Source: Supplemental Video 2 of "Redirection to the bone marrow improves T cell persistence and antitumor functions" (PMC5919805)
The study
The authors use a retrovirus to overexpress the chemokine receptor CXCR4 in mouse CD8+ T cells, transfer the cells into mice, and test how this affects where the cells go, how they behave and how they function. Control T cells carry a vector with GFP only.

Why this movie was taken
It is one of four intravital confocal time-lapse movies of skull (calvarial) bone marrow in living, non-irradiated Rag1-knockout mice, 8 weeks after T cell injection. Videos 1 and 2 show CXCR4-overexpressing cells; Videos 3 and 4 show control cells in separate mice. This one shows CXCR4-overexpressing cells. Green: GFP reporter in transduced T cells. Red: PE-conjugated anti-CXCL12 antibody, injected intravenously 15 min before imaging, marking CXCL12+ cells associated with the vasculature. Blue: injected 500-kDa Cy5-dextran, identifying blood vessels. Single panel; 61 frames over a stated 30 min, so about 30 s apart (inferred). No clock or scale bar is visible in the supplied frames.

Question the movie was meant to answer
How do the transduced T cells behave over time in the marrow, in relation to the vessels and the CXCL12+ cells?

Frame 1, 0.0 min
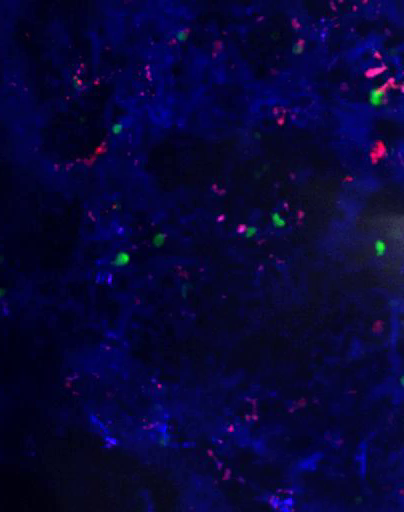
The calvarial marrow is a compact tissue threaded by wide, thin-walled sinusoids, here outlined patchily by the dextran tracer. From other work, endothelial and perivascular stromal cells in this niche make CXCL12, which signals through the Gi-coupled receptor CXCR4 to draw in leukocytes, strengthen integrin adhesion and retain cells in the marrow. The T cells here carry extra CXCR4, and the movie asks whether they stay beside CXCL12+ vascular cells, crawl between them or leave. Rag1-knockout hosts make no mature lymphocytes of their own, so these GFP+ cells are transferred T cells or their progeny that have persisted for 8 weeks.

At the start, about a dozen GFP+ T cells sit singly across the marrow. Several touch or nearly touch CXCL12+ cells, including one pressed against a branched CXCL12+ process and another beside a compact CXCL12+ body; others have no labelled neighbour. Most are rounded, but one is bent and elongated, as a crawling T cell can be, though one frame cannot show movement. Fainter T cells probably lie deeper. The antibody had only 15 minutes to spread from the blood, so it probably marks CXCL12 near vessels and misses deeper sources; some punctate signal could also be antibody taken up by phagocytes.

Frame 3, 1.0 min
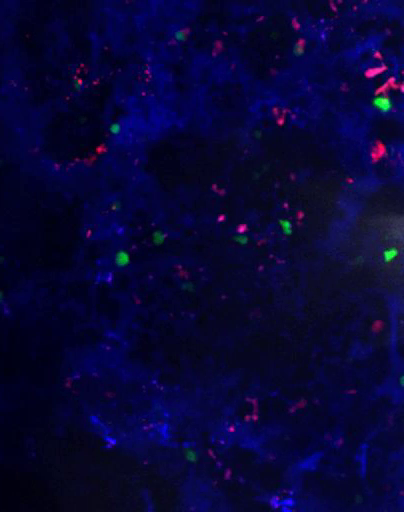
The T cells are alive and crawling, and they do so at very different rates. The CXCL12+ cells hold position, so this movement is the T cells' own and not tissue drift. The cell on the branched CXCL12+ process turns from upright to broad and slides along its underside without letting go. The one beside the compact CXCL12+ body slips from its flank to its underside, still touching it. The bent cell shifts by less than its own length toward nearby CXCL12+ spots, which supports the earlier guess that it was crawling. These shape changes fit amoeboid migration, with actin pushing the front and myosin contracting the rear, probably under Gi signalling from CXCR4.

The cell with no labelled neighbour moves about as far, so visible CXCL12 contact is not needed for motility. Deep in the lower marrow, a faint T cell apparently travels about two cell widths and brightens, probably rising toward the focal plane. Several others, mostly rounded, barely move.

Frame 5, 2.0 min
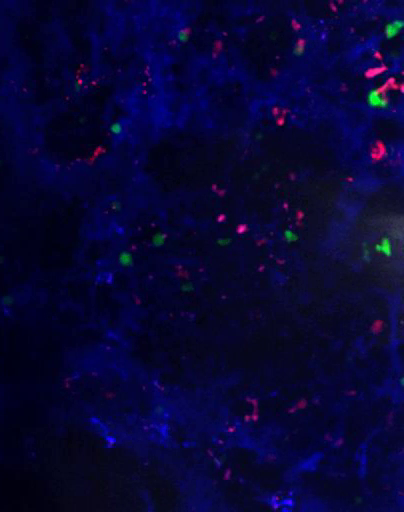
CXCL12 contact is not a fixed anchor: over this minute one T cell keeps its contact while another gives it up. The cell on the branched CXCL12+ process climbs around its tip and ends partly wrapped against it. The cell by the compact CXCL12+ body stretches away, then separates by about a cell length, dimming as it probably changes depth. The bent cell contracts and drifts off from the spots it had neared, so its earlier approach was not sustained homing. Adhesions are probably being made and released locally, with extra CXCR4 biasing the crawl without locking cells in place.

The T cell with no labelled neighbour sprouts several lobes, consistent with competing actin-rich protrusions, as a fainter T cell closes in beside it. Another T cell crawls in near the branched CXCL12+ cells. The deep lower cell advances toward CXCL12+ spots, then almost vanishes, probably leaving the focal plane; entry into a vessel cannot be excluded. Several rounded cells stay put.

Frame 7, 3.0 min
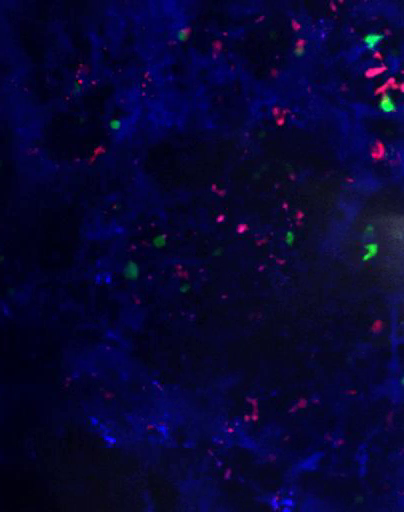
The most mobile T cells move by repeatedly choosing a front, and they do so both on and off CXCL12+ cells. The T cell with no labelled neighbour resolves its competing lobes into one axis with a tapered tail, crawls about a cell length, then bends as though turning. That fits one actin-rich front winning out while myosin pulls in the rear. It moves into the spot its fainter neighbour had held, and that neighbour reappears off to one side, so the two pass each other without a lasting contact.

The T cell on the branched CXCL12+ process slides beneath it and rounds up, still touching after three minutes, which suggests adhesion that is durable but mobile. Nearby, the newcomer crawls another cell length and flattens close to a CXCL12+ body. The T cell that left the compact CXCL12+ body keeps receding and fading. Another, beside dextran-bright spots, stretches, shifts, then broadens and dims, probably through a change in depth. Rounded T cells touching CXCL12+ cells elsewhere stay put.

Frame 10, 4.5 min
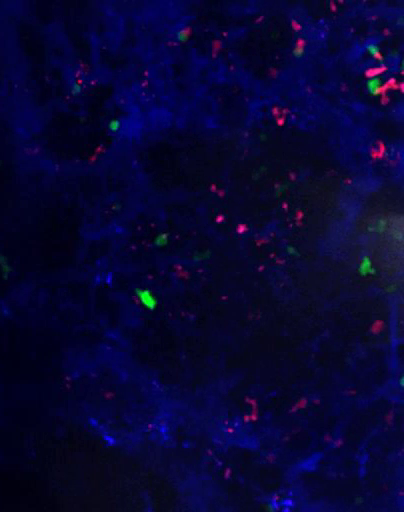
The T cells keep switching between crawling and pausing, and one that had dimmed beside the dextran-bright spots now moves fast. It stretches toward a small CXCL12+ spot, curls over it, then elongates past it with the spot left at its side, covering about two cell widths in 90 seconds. GFP cannot accumulate that quickly, so its strong brightening supports the earlier reading of depth change: it is probably climbing back into the focal plane. The encounter looks like a brief touch rather than capture.

The T cell on the branched CXCL12+ process instead crawls from its underside to its flank while still touching, probably by renewing integrin adhesions as it goes. Nearby, the newcomer narrows and reaches a CXCL12+ body. The T cell with no labelled neighbour shortens, advances about a cell length and sprouts lobes again, so its pause-and-repolarise cycle repeats. Another among the central CXCL12+ spots stretches and fades, probably changing depth. Several rounded cells, some touching CXCL12+ cells, stay put.

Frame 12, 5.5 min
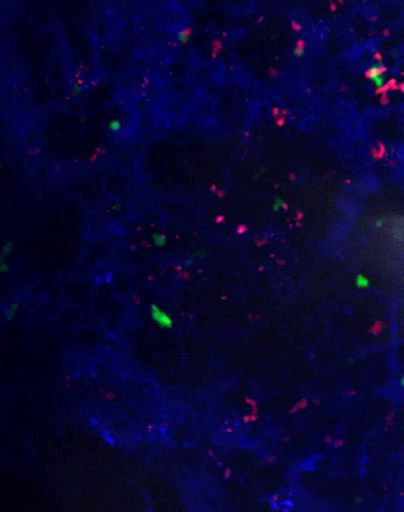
The fast T cell completes its departure from the small CXCL12+ spot, which supports reading that encounter as a brief touch. It advances about one cell length in this minute with a broad front and a trailing tail that narrows and then draws in as the body elongates, as expected when actin drives the front and myosin retracts the rear. It heads toward faint CXCL12+ spots, but chance could explain that direction.

Around the branched CXCL12+ process, two T cells converge instead of leaving. The newcomer appears to slide onto the adjacent elongated CXCL12+ body, where the signals overlap, while the other wedges between body and process. This patch may hold cells through local CXCL12 and integrin ligands, though depth overlap could exaggerate contact.

The T cell with no labelled neighbour retracts its lobes, compacts and still advances. Centrally, a faint T cell reaches a CXCL12+ spot and brightens, probably rising into focus. Several rounded cells stay put.

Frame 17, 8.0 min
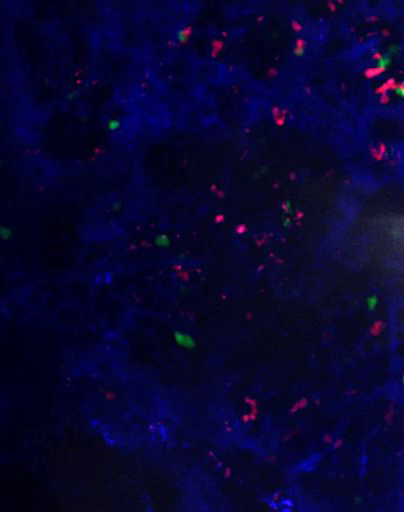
The patch around the branched CXCL12+ process hides its T cells rather than simply losing them. Both T cells seen there lose most of their signal within 30 seconds while the CXCL12+ bodies stay sharp, so the tissue did not shift. A dim GFP trace remains against the elongated CXCL12+ body, shifts to its far end by 7 min, and brightens beyond it at 7.5 min. One T cell therefore probably slid beneath the body and rose again on its other side, crawling over a CXCL12+ cell without leaving it. GFP also brightens at the far side of the process at 7.5 min; this may be the second T cell or a newcomer. Local retention remains possible, but it would be retention of a moving cell.

The fast T cell slows to little more than a cell length in 2.5 minutes, repeatedly broadening and re-elongating, and passes the faint CXCL12+ spots, favouring chance over homing. The T cell with no labelled neighbour first elongates sideways, then bends and turns toward a CXCL12+ body, without reaching it. Centrally, the faint T cell stretches between CXCL12+ spots. Two rounded cells remain against their CXCL12+ partners, so long contact and free crawling coexist.

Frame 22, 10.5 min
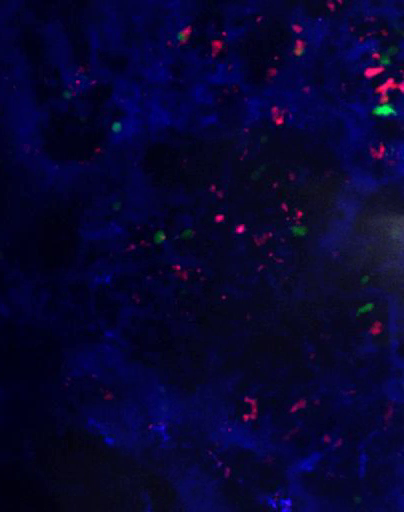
The T cells show contact as passing encounters in some places and as a lingering stay in another. Centrally, the T cell threaded between CXCL12+ spots gathers its thin, broken profile into one body and emerges below them, consistent with squeezing through a tight space. Farther left, an incoming T cell meets a rounded, stationary one, then separates as an elongated crawler within a minute, too brief to suggest a stable T cell pair.

At the branched CXCL12+ patch, a T cell stays in the gap between the elongated body and a small CXCL12+ spot throughout, dimming and brightening as it probably shifts in depth. A bright T cell enters under the process from beyond the imaged area; it could be the one that slipped past that edge two minutes earlier, so it does not prove exchange. The T cell that had turned toward a CXCL12+ body crawls past its flank without touching, thins and shortens, then reverses away from it and re-elongates.

The fast T cell broadens and fades over about 90 seconds while advancing about a cell length, probably by changing depth. One rounded T cell barely moves while the dextran signal around it brightens slightly; it may lie at a vessel wall, though depth overlap is possible.

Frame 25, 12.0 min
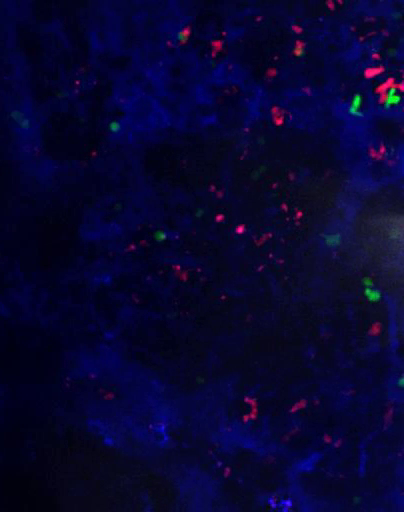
The T cell that emerged below the central CXCL12+ spots leaves them for a dextran-lined vessel. It crawls quickly for about a minute with a tapered rear, then slows and spreads into an angular shape where its GFP overlaps the dextran. It may be adhering to the vessel's outer wall, but it could also lie above or below it, and nothing shows it crossing.

At the branched CXCL12+ process, one bright profile resolves into two T cells. One climbs onto the process and sends out forked lobes; the other crawls away and bends sharply. Two overlapping cells separating is likelier than division, since no rounding or cleavage furrow preceded it. Nearby, the T cell that had lingered beside the elongated CXCL12+ body fades out. Contact and departure thus occur together at this patch.

The T cell with no labelled neighbour crawls farther from the CXCL12+ body and up against a fainter T cell that surfaced ahead of it by 10 min. This could be the companion it met earlier, but that cell had been out of view for about four minutes, so a second meeting cannot be claimed. Other T cells appear at the margins, while rounded ones stay put.

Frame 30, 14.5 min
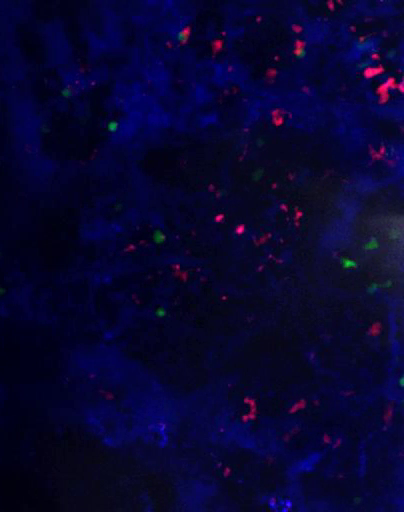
The T cell that had spread over the dextran-lined vessel leaves it within about two minutes, so the arrest was brief. It narrows, crawls off the dextran signal and continues roughly two to three cell lengths beyond the vessel; it may have been crawling along the outer wall or only above or below it, and nothing indicates entry into the blood. Meanwhile the T cell with no labelled neighbour leaves its fainter companion and crawls about two cell lengths the opposite way. The two crawlers nearly touch at 13.5 min and pass each other, another meeting without a stable pair; the second ends compact beside the vessel the first has just left.

The branched CXCL12+ process loses both T cells. One slides along it and out of the imaged area; the other straightens, rounds the neighbouring CXCL12+ body and fades. Dim GFP appears where dextran is strong before that cell has faded, so it is probably a separate T cell, possibly near a vessel. High CXCR4 thus permits visits and release here. A rounded T cell elsewhere brightens almost in place, probably rising into focus, while other rounded cells still touch CXCL12+ partners.

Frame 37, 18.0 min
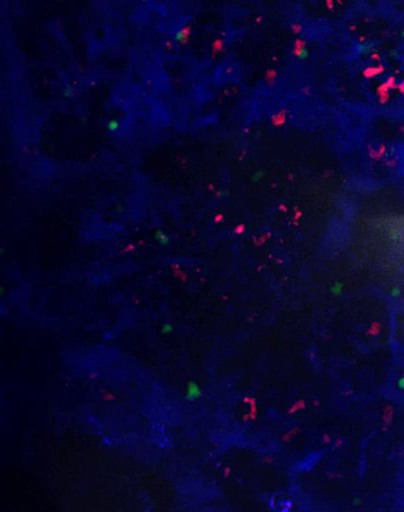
The T cells pass one another at different depths, so one fading and another brightening can look like a single cell sprinting. Beside the vessel, the compact T cell that had just crawled there stays nearly still until 16 min, then shrinks and disappears by 17 min. A second, dim T cell has meanwhile crawled in about three cell lengths since 14.5 min; it brightens about two cell lengths from the first, then pauses and dims. The first probably sank out of focus, though a rapid dash that overlapped the second cannot be excluded. The newcomer came from a dim two-lobed profile that parted into two cells around 15 min, probably overlapping neighbours; the other half settles beside the right-hand vessel and stays.

Elsewhere, a rounded T cell deforms and slides around a small, fixed CXCL12+ spot, fading while still overlapping it. It is probably adhering and releasing locally as it changes depth. A formerly compact T cell lower in the marrow elongates, advances over a cell length and shortens again. Below it, another brightens while crawling more than a cell length toward a dextran-rich area, probably rising into focus; exit from a vessel cannot be excluded.

Past the branched CXCL12+ cells, a T cell appears at 16 min and leaves the imaged area within two minutes. Two rounded cells still hold their CXCL12+ partners, while another stays put without clear contact.

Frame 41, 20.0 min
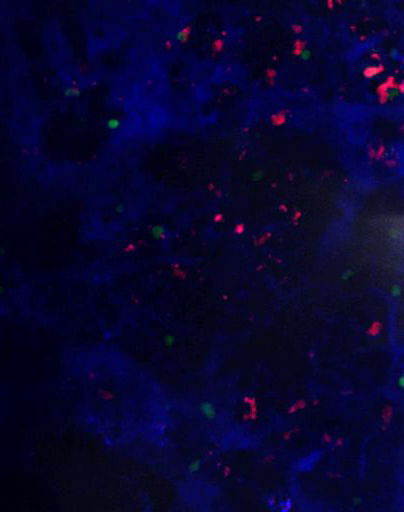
The T cell that was sliding over a small CXCL12+ spot now keeps its contact. It rounds up and brightens slightly within 30 seconds, then holds the spot at its edge for the rest of the interval, so the earlier fading was not departure. Adhesion has probably outlasted its crawling shape.

Other T cells are crawling freely. The one at the edge of the dextran-rich area stretches, crawls nearly two cell lengths farther in and compacts, dimming where its GFP overlaps dextran. It may be following a sinusoid's outer wall or sinking below it; entry cannot be excluded. Below it, a newly visible T cell crawls about three cell lengths toward it in about 90 seconds. Near the vessel, the T cell that had brightened and paused there elongates, tapers and moves about a cell length while fading.

GFP reappears beneath the branched CXCL12+ process at 20 min, so T cells are again visiting this patch, while two rounded cells still sit with their CXCL12+ partners.

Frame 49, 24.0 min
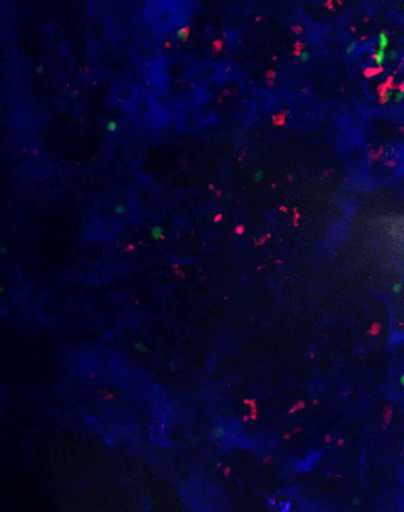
A T cell surfaces directly on the elongated CXCL12+ body beside the branched process, showing that this patch still receives visitors. GFP overlaps the body at 20.5 min, probably as the cell rises from depth. By 22 min it has crawled off and lengthened, then it bends and sprouts a side lobe over a small CXCL12+ spot instead of leaving, as if one end is held by adhesion while actin explores elsewhere. Dim GFP under the branched process is probably a second cell. A fainter T cell enters nearby, crawls past, then slows and fades.

Farther left, a T cell among small CXCL12+ spots stretches into a rod along a dark, dextran-poor area, pauses, then draws back and nearly vanishes by 24 min. Its advance was thus abandoned, probably by repolarising and changing depth. The cell in the lower dextran-rich area moves over a cell length farther in, dims, and from 22.5 min stops, its GFP overlapping dextran; it may have arrested at a vessel wall, or just above or below it, and nothing shows entry. Rounded T cells, including the one on its small CXCL12+ spot, stay put.

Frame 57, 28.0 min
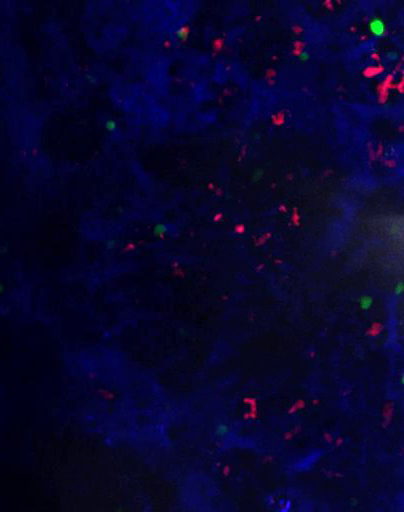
The T cell that had been probing beside the elongated CXCL12+ body now lets go, so the apparent tether of the last interval was temporary. It pulls free of the small CXCL12+ spot between 24.5 and 25 min and crawls well over its own width away with a bent, then two-lobed body, reverses slightly after 26.5 min and rounds up by 28 min. Shortening into a compact cell probably explains much of its brightening, along with a change in depth. Rounding alone does not indicate division or death; it more likely marks a pause as the cell loses its front. The dim GFP under the branched process also disappears.

A second T cell surfaces near the right-hand vessel at 26.5 min and crawls toward a CXCL12+ body, without reaching it. Farther left, a T cell brightens where the rod-shaped one had drawn back, probably the same cell, elongates past small CXCL12+ spots bordering a dextran-poor area, then fades within about two minutes. Lower down, another crawls about two cell lengths between 24 and 26.5 min and fades, while the one in the dextran-rich area does not move. A dim crawler also passes the T cell anchored on its small CXCL12+ spot, which keeps its contact. Long holding and free crawling therefore persist side by side.

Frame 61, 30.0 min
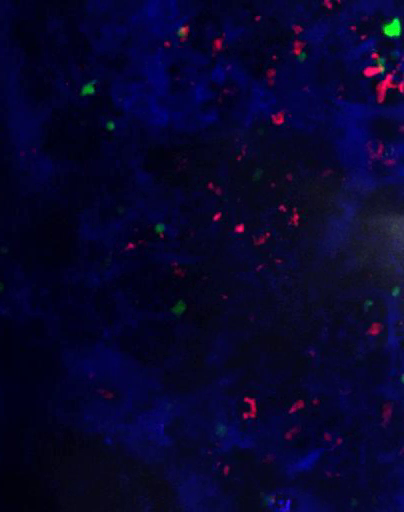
The T cells end as they began, some crawling and others holding still, so the mix continues rather than settling. The bright cell that had rounded up near the branched CXCL12+ cells repolarises within 30 seconds, lengthening and broadening in turn, and shifts sideways by less than its own width, so its rounding was a pause. At the patch itself, a dim T cell slides along the edge of the elongated CXCL12+ body from 28.5 min and brightens in the gap between that body and a small CXCL12+ spot, probably rising into focus there.

Two more T cells emerge over 90 to 120 seconds. One, probably the cell that had faded there, brightens nearly in place and sprouts lobes above a dextran-poor area; the other crawls nearly two cell lengths toward CXCL12+ spots without reaching them. The cell by the right-hand vessel breaks into a thin, dim profile, never touching its CXCL12+ neighbour and probably changing depth. The cell in the lower dextran-rich area has now stayed in place since 22.5 min.

Rounded T cells still sit against CXCL12+ partners, yet another stays put without labelled contact, so visible CXCL12 does not by itself explain arrest. No T cell clearly entered the blood; whether extra CXCR4 causes this mix needs the control movies.

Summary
Marrow sinusoids and their neighbouring stromal cells form a niche where, from other work, CXCL12 acts through CXCR4 to promote leukocyte adhesion, motility and retention. Here, CXCR4-overexpressing T cells used this niche in two ways. Several rounded cells stayed almost in place from 0 to 30 min, some against CXCL12+ partners and one beside a dextran-rich area without labelled CXCL12 contact. Others crawled in bursts, repeatedly elongating, sprouting lobes, turning and rounding up, probably as actin-rich fronts formed and collapsed. One fast cell covered about two cell widths between 3 and 4.5 min, touching a small CXCL12+ spot and moving on. At the branched CXCL12+ patch, one T cell clung to the process until about 5.5 min; a T cell then probably slid beneath the elongated body and lingered beyond it until about 11.5 min, and others came and went through 30 min. One T cell spread over a dextran-lined vessel around 12 min and left by 14.5 min; another crawled into a dextran-rich area and stayed from 22.5 to 30 min. Many crawlers brightened or faded, probably by changing depth.

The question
The movie answers this partly. The T cells behave heterogeneously: some hold position beside CXCL12+ cells throughout (compare 0, 10.5, 20 and 30 min), while others crawl, touch and release them (4.5, 5.5, 12 and 25 min). Visible contact is thus neither required for movement or arrest nor sufficient to stop a cell. The vessel relation is weaker evidence: T cells overlap dextran at 12, 20 and 22.5 to 30 min, but a single view cannot separate the wall from the tissue above or below it, or from the lumen. No crossing was clear. The movie cannot show that extra CXCR4 causes this mix: the two control movies also contain both still and crawling cells, though with fewer GFP+ cells in view (about 1 to 3 clearly detected per frame, against 7 to 8 in the two CXCR4 movies). These are single fields in different mice, so the difference suggests but does not establish greater accumulation.

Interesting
1. T cells repeatedly appear at the branched CXCL12+ patch. It could be a local hub rich in CXCL12 or integrin ligands, or a favourable path between depths. I am confident of the repeated occupancy, not of how many different cells came or of enrichment over chance, because cells dim beneath the CXCL12+ bodies and cross the image edge. Three-dimensional tracking against randomised positions, then CXCR4 or integrin blockade, would test it.

2. Some T cells remain rounded and nearly fixed for 30 min, with or without labelled contact. They may be strongly adherent, confined or resting, or held by CXCL12 the antibody missed. The stillness is clear, its cause unknown. Longer imaging with a CXCL12 reporter, a calcium sensor and the CXCR4 inhibitor AMD3100 would help.

3. The anti-CXCL12 label redistributes. The beads bordering a dextran-poor area fall to about half by 4 min and are nearly gone by 14 min, while several discrete bodies gain signal and a V-shaped one fills in to a compact form. Uniform bleaching or sideways drift would not do both. Antibody may leave the vessel lining and collect in cells that take it up, so some late CXCL12+ bodies could be phagocytes; local focal change remains possible, since another large body dims. Confidence is moderate for the redistribution, low for its cause. Isotype-PE controls, z-stacks and macrophage and endocytic markers would discriminate.

